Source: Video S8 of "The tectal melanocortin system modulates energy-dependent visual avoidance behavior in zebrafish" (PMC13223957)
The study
The authors ask whether hypothalamic melanocortin signalling (Pomc neurons, receptor Mc4r) acts on the optic tectum, a visual centre, and whether it affects how fed or starved larvae respond to small moving objects. They use drugs, a dominant-negative Mc4r expressed in tectal cells, calcium imaging and behaviour tests.

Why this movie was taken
It complements tests with artificial dots by using live organisms. A single freely swimming 7 dpf larva (about 3.5-4 mm long) is in a shallow round chamber (20 mm wide, 2.5 mm deep), lit from below by a ring LED, so it looks bright on a dark background. The ciliate Diophrys sp., slightly smaller than paramecia, was hand-picked from paramecia cultures and added. No fluorescent marker is being read. The genotype and feeding state of this larva are not stated. Single panel, no printed clock or scale bar. Behaviour in this assay was recorded at 35 frames per second; playback is slowed by 50%.

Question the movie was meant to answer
How does a larva behave when it meets a small live ciliate?

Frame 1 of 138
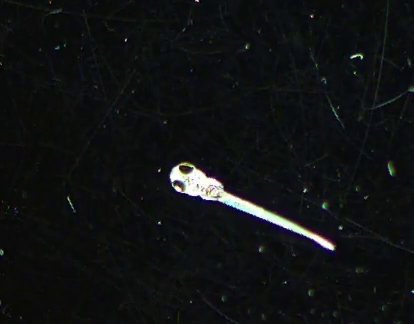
The system is a visual choice made by a larval zebrafish: treat a small moving object as food and approach, ignore it, or turn away. Retinal ganglion cells report the object to the contralateral optic tectum, whose output reaches hindbrain and spinal motor circuits that produce short swim bouts. In other larval work, small objects tend to evoke orienting and approach and larger ones avoidance, and hunger shifts this balance toward approach, partly by raising the size limit of what counts as prey (PMC9928868). The study asks whether hypothalamic Pomc neurons, acting through Mc4r on tectal cells, contribute to that shift. This movie shows only behaviour, and the larva's feeding state is not given, so it cannot isolate the pathway.

The larva is probably at the very end of a bout, since its trunk is straight but its tail tip is still slightly bent. A small bright object lies just ahead of its snout, roughly 0.2-0.3 mm away if the body is about 4 mm long. Its size and position make it a candidate *Diophrys*, though only self-driven movement will separate it from the many similar specks. The long axes of the eyes seem tilted inward at the front, which would fit the convergence that accompanies prey tracking in larvae, but one frame gives no resting angle for comparison.

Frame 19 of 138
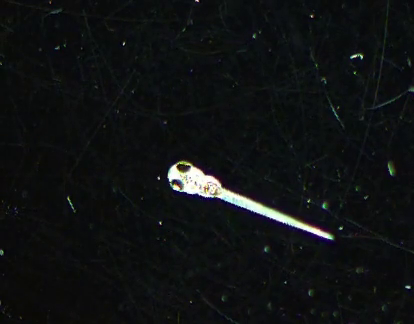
The larva is not swimming. It appears to be settling passively after a bout, with no visible tail beat. The tail straightens and swings only a few degrees, slowing steadily, while the head creeps forward by less than 0.1 mm. That fits water drag damping the leftover motion of a relaxed trunk.

The object ahead moves by about 0.15 mm to the larva's presumed left, so it now sits off the head axis but about 0.2 mm from the head, as near as it has been. Its path is an arc: it first slides away from the head and then curves back toward it while the larva is almost still. A particle pushed by dying flow should slow rather than double back, so this favours a swimming ciliate, though local flow remains possible. The larva makes no sharp turn or strike, and its eye angles do not clearly change. Its visual system probably has the object in view, but no decision to approach or avoid is visible yet.

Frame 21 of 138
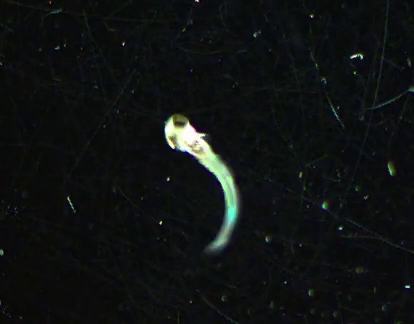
The larva turns away, breaking its rest with a sudden, vigorous turn that resembles avoidance. Its head and front trunk first bend toward its presumed right, opposite the object, while the rear body curves the other way. The tail then sweeps into a deep left-hand bend as the head moves about 1 mm, mostly sideways to its old axis, though its heading changes by only about 20°. Trunk muscle on the right, then the left, probably contracts in this sequence, using the counter-bend for thrust. At 35 frames per second this takes about 60 ms, too coarse to time the onset. However, the right pectoral fin, and apparently the left, open with the first bend, whereas in other larval work the fins stay folded during short-latency C-bend escapes (PMC3281131). That argues against the fastest, Mauthner-type escape.

The likely *Diophrys* is left near where it was, shifted about 0.2 mm, possibly by the larva's wake, so it was not captured. A tectal signal relayed to hindbrain turning neurons could drive the turn, but touch, water movement or a spontaneous bout remain possible. The eyes look uneven, perhaps because the body rolls.

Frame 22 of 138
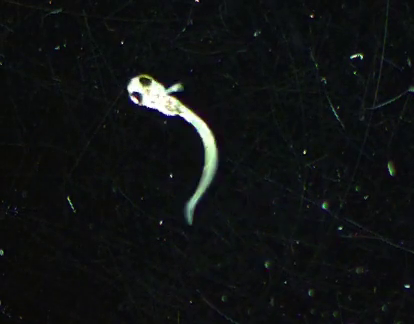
The larva turns the vigorous turn into forward propulsion, carrying itself away from the likely *Diophrys*. The head travels about 1.2 mm in this one frame, near 40 mm/s if frames are 1/35 s apart, mostly along its new heading. The rear body stays bowed to the larva's left, while the last part of the tail now curves the opposite way. Trunk muscle on the left is probably still shortened, with the flexible tip lagging in the water or a return stroke beginning. The head swings back left by only about 15°, which fits recoil from the bend better than reorienting to prey.

The right pectoral fin is now held well out from the body, perhaps adding drag or stabilising the turn. The eyes look more even, which supports a brief roll or motion blur earlier.

The gap to the likely ciliate roughly doubles, to about 2 mm. It shifts only about 0.1 mm, perhaps drawn by the wake. This strengthens the case for retreat over pursuit, but not for a visual trigger.

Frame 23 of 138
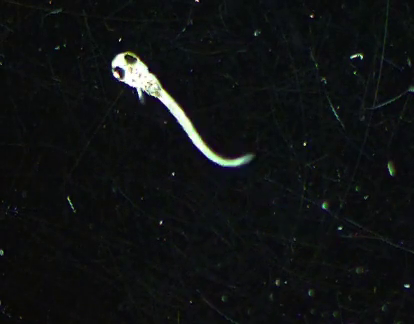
The larva is now in the return stroke, turning the one-sided bend into a left-right swim cycle that carries it farther away. The front trunk straightens and the rear body, bowed left a frame ago, now hooks to the right, with the tail tip sweeping about 2 mm. Spinal circuits probably drive this by activating right-side trunk muscle while commissural inhibition silences the left. One frame could hide extra half-beats.

The head advances only about 0.6 mm, half the previous step, and swings right by about 15°, reversing its last swing, which supports recoil over reorienting.

The right pectoral fin has folded and the left one now stands out. Alternating fins accompany slower swimming in other larval work, whereas fins are usually tucked in fast swimming, so this weakens the drag idea and mildly argues against a sustained fast escape.

The likely *Diophrys* barely shifts, while its distance from the head grows to about 2.7 mm. The larva shows no return to it.

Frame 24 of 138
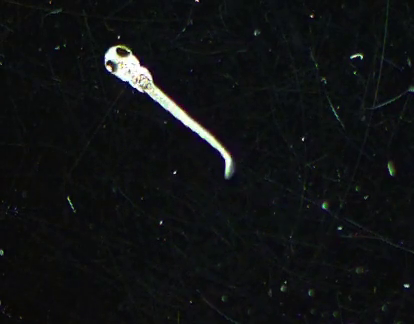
The larva is finishing its left-right cycle and losing thrust, so the bout away from the likely *Diophrys* appears to be fading. The trunk, curved along much of its length one frame ago, is now straight, and only about the last 0.5 mm of tail bends, this time to the left. That pattern fits a bend running off the tail tip: trunk muscle has probably relaxed nearly to balance while the flexible tip either trails or makes a last weak left stroke. The head moves only about 0.2 mm, against 0.6 mm before, and its heading changes by just a few degrees, as expected when smaller tail forces produce less recoil.

The left pectoral fin has folded back, so the fin alternation does not visibly continue.

The likely ciliate moves under 0.1 mm and now lies nearly 3 mm from the head. Another moving speck lies within about 0.3 mm of the head's right side, but the larva does not turn toward it. Whether it is alive or pushed by the larva's bow wave is unclear.

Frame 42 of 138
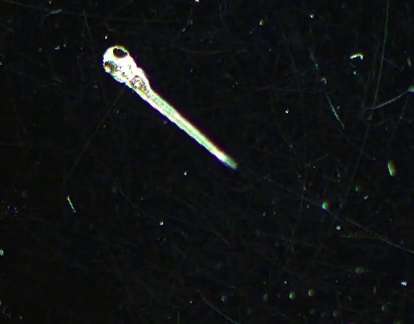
The bout has ended and the larva has entered the pause that separates swim bouts. The bent tail tip is straight within about 90 ms, and for the next 0.4 s or so (if frames are 1/35 s apart) the trunk, head and heading hold nearly still. Its spinal swim circuits have probably fallen quiet, and at this body size water drag stops a larva almost as soon as thrust ends.

The water around it probably settles more slowly. The speck beside the head slides about 0.3 mm across the front of the snout, and the likely *Diophrys* drifts about 0.25 mm toward the tail, both fastest at first. Such slowing fits decaying flow from the bout better than steady swimming, so the candidate's identity as a live ciliate is less secure than the earlier notes implied.

The larva makes no orienting turn or strike at the nearby speck, and shows no clear eye convergence, though a slight body roll could hide a small change. It also makes no return to the first object.

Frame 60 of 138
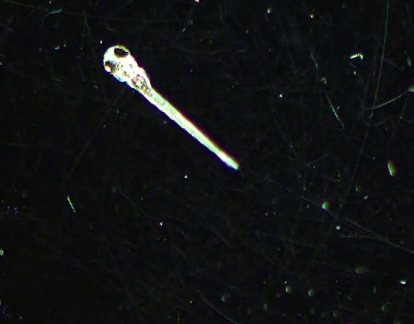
The larva extends its pause, keeping its trunk straight and its heading fixed for another half second or so (about 1 s in all at 35 frames/s). Its spinal swim circuits are probably still silent, since no tail beat appears.

The body is not perfectly still. The tail tip brightens gradually and the left eye, half hidden since the bout, becomes a little more visible. That fits a slow roll back toward level, either passive or a small postural correction, better than eye convergence.

The speck beside the snout creeps only about 0.15 mm along a nearly smooth line and draws no orienting turn. The likely *Diophrys* sits nearly still at first, then follows a curve about 0.1 mm long. Starting from rest does not fit a decaying wake, so self-propulsion regains ground. Off the right flank, another speck travels about 0.35 mm, and a more distant one covers about 0.3 mm on a heading some 55° different. Both weave gently from side to side as they go, as expected of ciliates, which typically swim along helical paths (PMC8531007). One uniform current would not send them different ways. The larva responds visibly to none of them; whether it sees them is unknown.

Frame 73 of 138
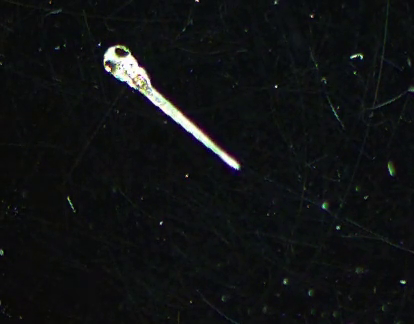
The larva remains in its pause, now about 1.4 s long at 35 frames/s, with its head, heading and tail outline almost fixed. Its spinal swim circuits are probably still quiet, although muscle relaxation and neural activity cannot be read directly. The trunk brightens gradually toward the tail and the left eye comes further into view, which fits the slow roll toward level continuing; neither eye makes a clear turn that would suggest convergence on prey.

The likely *Diophrys* and the speck by the snout each shift less than 0.1 mm, so neither shows convincing self-propulsion in this interval. The speck about 2 mm off the right flank keeps moving headward, covering almost 0.25 mm, and at least two distant specks travel 0.2-0.25 mm. One of these takes a course roughly 60° from the others, and each path weaves side to side by about 0.04 mm or more, repeating about every half second. Specks on the floor stay fixed and drifting ones trace smoother lines. Separate headings and weaving fit several living ciliates swimming in the dish better than one shared current. The larva visibly responds to none of them.

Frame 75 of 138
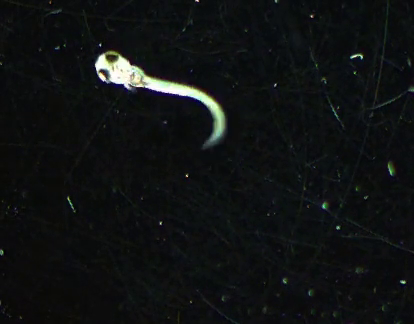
The larva ends its roughly 1.4 s pause with a new bout that begins as a left turn. The mid-trunk first curves left while the tail tip kicks right, and one frame later the rear body forms a deep left-hand hook. This fits left trunk muscle contracting from front to back, with the flexible tip at first lagging in the water, although a brief active right-side stroke is possible. The head swings left by about 20° and moves only about 0.2 mm, so reorientation outweighs propulsion so far.

Both pectoral fins flick open at onset, then mostly fold, perhaps helping to stabilise or pivot the body. The eyes show no clear convergence, and motion blur hides any further change in roll.

The speck by the snout hardly moves, and the larva turns away from it without striking. With no looming object or fast approach visible, a spontaneous bout is at least as likely as avoidance; undisturbed larvae start a bout about every 1.2 s in other work (PMC4841782). The likely *Diophrys* lies well behind on the left, so this is not yet pursuit.

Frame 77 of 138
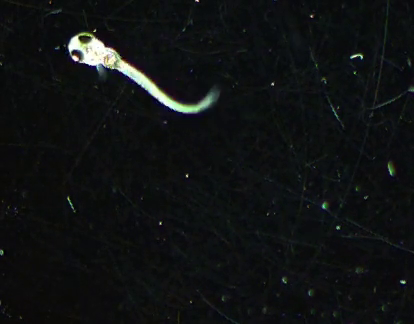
The larva converts its turn into forward swimming, reversing the left-hand bend into a right-hand one over about 60 ms. The rear body first unrolls while still bowed left, with the tip already flicking right. The bend then crosses over and the tail hooks right, its tip sweeping more than 1 mm in the last frame. Right trunk muscle is probably contracting as the left is inhibited. The head advances about 0.4 mm per frame (roughly 13 mm/s), about a third of the first bout's peak step, while its heading wobbles only 5-10°, as expected from recoil.

The pectoral fins alternate again, right out and then left, with the same timing relative to the body bend as in the first bout. Coordinated fin and trunk rhythms of this kind fit slow, routine swimming better than escape.

The nearby speck moves about 0.3 mm headward, ending beside the right eye, probably pushed by water ahead of the head. The larva passes it without a strike or clear eye convergence, and still moves away from the likely *Diophrys*.

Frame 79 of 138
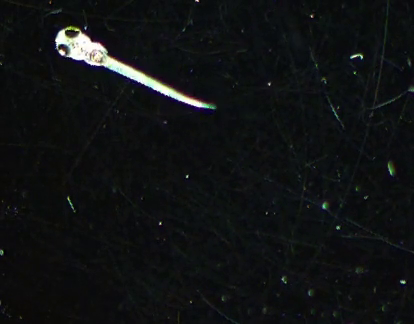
The larva is ending its second bout, with thrust fading over about 60 ms. Its right-hand hook unrolls in one frame, leaving a small leftward bend at the tail tip, and by the next frame the trunk is nearly straight with only a slight tip bend to the right. The last waves are probably running off the tail as spinal drive falls, though passive recoil of the tip could contribute. The head advances about 0.25 mm and then 0.1 mm, while heading changes by only a few degrees. The left pectoral fin folds as the tail stroke weakens, repeating the ending of the first bout. This supports routine swimming produced by a repeatable motor pattern.

The speck near the right eye travels about 0.2 mm with the larva and slows as it slows, which strengthens the case for entrained water. The snout also comes to rest over two faint marks that have stayed fixed since the clip began. They vanish under the bright head, and with no strike or clear eye convergence this is the larva stopping over debris, not a capture.

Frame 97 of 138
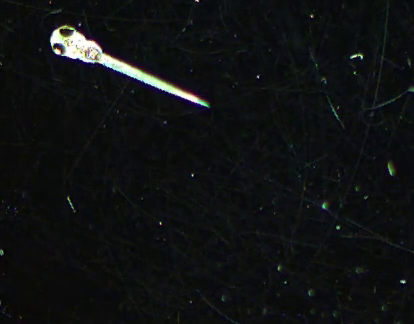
The larva has returned to rest, repeating the bout-and-pause rhythm seen after its first swim. The last tail bend is gone within about 90 ms. The head coasts only about 0.1 mm, mostly in the first few frames, then the body stays straight and still for the rest of the roughly 0.5 s. Spinal swim circuits have probably fallen quiet, with drag removing the remaining momentum. Both eyes move with the head and show no clear convergence, so a hunting state is not evident.

The speck by the right eye advances about 0.15 mm, little more than the head itself, and draws no orienting turn. Behind the tail, the speck earlier seen off the right flank moves about 0.3 mm headward on a bending path. The likely *Diophrys* that began beside the snout now lies off the left flank, about 4 mm from the head, and moves about 0.1 mm roughly the opposite way, weaving as it goes. These opposed, non-slowing, curved paths argue against one shared current and favour self-propulsion. The larva visibly pursues neither.

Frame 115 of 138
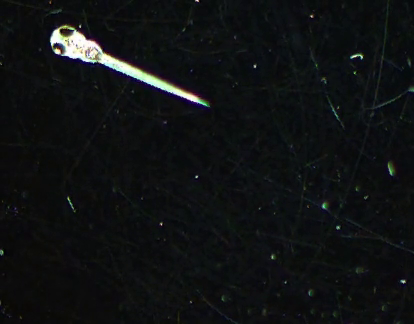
The larva prolongs its second pause to about 1 s at 35 frames/s, holding its trunk straight and its head and heading fixed. No tail beat appears, so its spinal swim circuits are probably still quiet. The eyes show no convergence to suggest prey tracking. The speck by the right eye shifts only about 0.05 mm and draws no turn.

The surroundings are livelier. The speck behind the tail covers about 0.25 mm, slowly at first and then at roughly twice the speed. The likely *Diophrys*, off the left flank, is almost still, then moves about 0.1 mm tailward. Speeding up beside a motionless larva does not fit a dying wake. In both, the slow and fast phases belong to a weave that has repeated about every 0.5-0.7 s, which fits a ciliate circling along a helix (PMC8531007) better than drifting debris. A more distant speck glides about 0.3 mm nearly parallel to the first, but the likely *Diophrys* heads across both, so one current cannot carry all three. The larva approaches and avoids none of them, and whether it sees them is unknown.

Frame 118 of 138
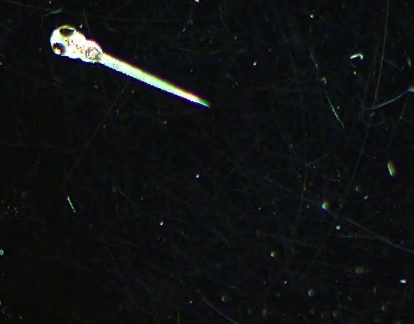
The larva stays in its second pause, now about 1.1 s long at 35 frames/s. Its trunk, tail tip, head and eye angles do not visibly change over these 90 ms or so, so neither a tail beat nor eye convergence marks the start of a new bout or a hunt.

The only clear motion is around it. The speck behind the tail and the more distant one each move about 0.06 mm obliquely headward, in almost the same direction and at almost the same speed, though they lie roughly 4 mm apart. Over so short a time the match may be chance: earlier in this pause their headings differed by about 35°, and each had been weaving on its own path. The likely *Diophrys* off the left flank creeps about 0.02 mm tailward, across their course, and specks on the floor stay still. Separate swimmers therefore explain the motion better than a shared current. The larva responds to none of them.

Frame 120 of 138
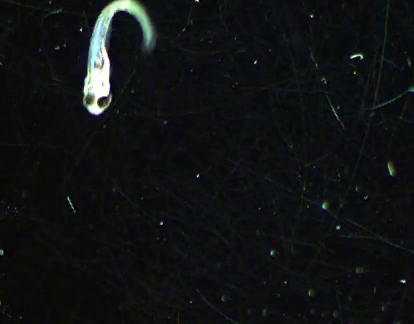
The larva ends its 1.1 s pause with its largest turn so far, swinging its heading about 105-110° left within roughly 60 ms. The head and front trunk bend left first while the tail tip curls right. One frame later the rear body forms a deep left-hand hook, the tail tip lying nearly parallel to the head. This repeats the second bout's onset with greater amplitude, which fits strong left trunk contraction travelling tailward, probably with right-side inhibition. The head travels about 1.2 mm in the second step, much of it from rotation, so this is mainly reorientation.

The right pectoral fin flares at onset. The left eye then looks tilted inward, but trunk roll and blur prevent a claim of convergence. As the head swings off the two fixed marks it had covered, they are still there, so nothing was eaten at that spot.

The turn is away from the speck beside the right eye, yet that speck had drawn no response for about a second. Avoidance, touch or a spontaneous large turn all remain possible. The deep whole-tail bend argues against the fine, tail-tip-driven turns larvae use to align with prey. The fin at onset argues against a short-latency Mauthner-type escape, in which fins stay folded (PMC3281131), though the frame rate is too low to be sure.

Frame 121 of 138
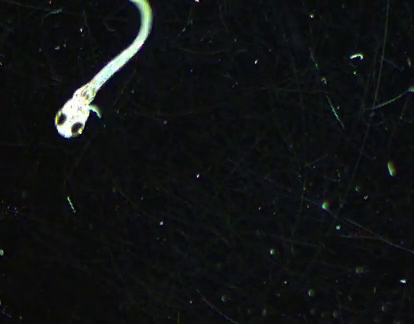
The larva is converting its large left turn into forward swimming by reversing the bend within about 30 ms. The deep left-hand hook has unrolled: the front trunk is nearly straight, while the rear body now curves right, with the tail tip outside the field. Right trunk muscle is probably contracting as commissural inhibition silences the left, though one frame could hide part of a stroke.

The head advances about 0.8 mm (near 27 mm/s), faster than in the second bout but slower than the first bout's peak. It also swings back right by about 25-30°, trimming the net turn to roughly 80°; recoil from the tail reversal explains this without a target.

The left pectoral fin stands out during the rightward tail stroke, as in both earlier bouts, so even this vigorous turn seems to feed into the same swim pattern. The eyes look more even, with no clear convergence, and no distinct speck lies close ahead, so prey pursuit is not evident.

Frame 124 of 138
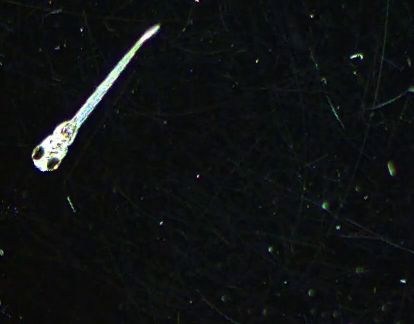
The larva is ending its third bout, coasting to a near stop within about 90 ms. Its head advances roughly 0.5, 0.3 and then 0.1 mm per frame, with only a few degrees of heading change, so the large turn is complete and appears not to be followed by a corrective aim. The rightward bend runs tailward while the tip flicks left. The trunk then nearly straightens, leaving a small left bend at the tip. Spinal drive is probably fading while drag absorbs momentum, although a weak last left stroke is possible.

The left pectoral fin is folded one frame after standing out, as at the end of both earlier bouts, so a vigorous turn still closes with the same pattern.

The eyes show no clear convergence. A thin object about 1 mm from the snout, ahead and to the left, stays still and draws no response, so it is probably debris. A remote speck far off the left side keeps its earlier slow pace of about 0.06 mm, unaltered by the bout, which fits a background current or slow swimmer better than this larva's wake.

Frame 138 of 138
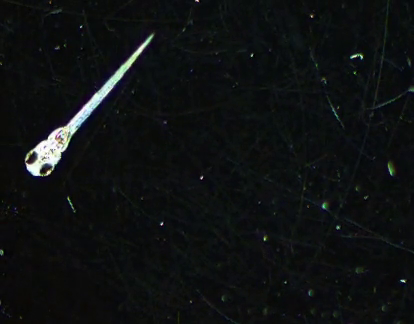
The larva returns to rest for a third time, repeating the bout-and-pause rhythm that has organised the whole clip. The small tail-tip bend is gone within about 60 ms. The head then coasts about 0.2 mm in total, most of it early, while heading barely changes. For the remaining 0.3 s or so (at 35 frames/s) no tail beat appears, so spinal swim circuits have probably fallen quiet and drag has absorbed the momentum.

Two distant specks keep travelling obliquely, covering about 0.25 and 0.2 mm, so their motion does not follow this larva's wake. The likely *Diophrys*, the object that began beside the snout, is nearly still and then moves about 0.09 mm across their course. It has kept weaving with a period near 0.7 s long after the wake died, so it is probably a living swimmer, although its species cannot be read at this resolution.

The larva neither orients to them nor shows clear eye convergence, and both eyes are now equally visible, as if the body is level. The clip therefore shows one turn away from a likely ciliate and no evident capture, but cannot establish visual avoidance, hunger state or Mc4r involvement.

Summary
The larva moves in discrete swim bouts, in which spinal circuits bend the trunk left and right and water drag then stops it. The tectum and hindbrain can bias each bout toward or away from an object, but no neural activity is recorded here. Times assume 35 frames/s.

The larva first rests for about 0.5 s with a likely *Diophrys* 0.2-0.3 mm from its snout, closest just before it leaves. At 0.55-0.65 s it bends sharply right and swims off, peaking near 40 mm/s. Its head ends nearly 3 mm from the object, although its net heading changes only about 20°. It pauses for about 1.4 s. A slower bout at 2.1-2.25 s brings it back left by a similar angle, and a second pause lasts about 1.1 s. At 3.4-3.5 s it makes its largest turn, about 70-80° left in net terms, then rests until the end at 3.9 s. No strike, clear eye convergence or evident capture appears. Meanwhile at least four small objects, including the first one, weave along separate courses with a period of about 0.5-0.7 s. Ciliates typically swim along helical paths (PMC8531007), so these are probably alive.

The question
The movie answers it partly. After meeting a small, probably living object, this larva turns away and does not return. Frames 1-19 show the encounter, frames 21-24 the retreat, and frames 42-138 the lack of pursuit. This fits the study's text, which cites this clip and the paramecium one when saying that sated larvae avoid such ciliates, mostly by slower turning swims. In the paramecium clip a larva likewise turns with fins open and leaves without a strike. One clip cannot show the cause, however. Undisturbed larvae start a bout about every 1.2 s (PMC4841782), and the later bouts here start 1.3-1.5 s apart with no clear trigger, so the first could also be spontaneous; touch or water movement are possible too. The object looks only about a third as long, relative to the larva, as the paramecium in the companion clip, so its species is unconfirmed. Another speck stayed close to the head for over a second without an orienting response (frames 42-73, then 97-118), but it drifted mostly with the water and may be debris. The feeding state and genotype of this larva are not stated, so the movie alone says nothing about Pomc or Mc4r.

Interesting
1. The left pectoral fin opens during the rightward tail stroke in all three bouts, and the right fin is out with the leftward bend. This is the known coordination of slow larval swims, in which the fin opposite the tail bend opens; fins stay folded in short-latency escapes (PMC3281131). Even the abrupt first and third turns therefore look more like routine or slow avoidance turns than Mauthner-type escapes. I am moderately sure. Filming at 500 frames/s or more, with Mauthner cell imaging, would test it.

2. The larva seems to lie rolled after the first bout, with its left eye half hidden. It levels slowly during the long pause and further with the next two bouts, until both eyes are equally visible. Bouts may help restore posture through vestibular input. My confidence is low, since roll is inferred from brightness and eye visibility. Side-view filming and larvae lacking utricular otoliths would test it.

3. The second and third bouts both turn left. Larvae are known to chain same-side turns through hindbrain circuits (PMC4841782), but two turns may be chance, and a nearby speck or wall could bias them. Long recordings in empty chambers, with hindbrain imaging or ablation, would separate these.

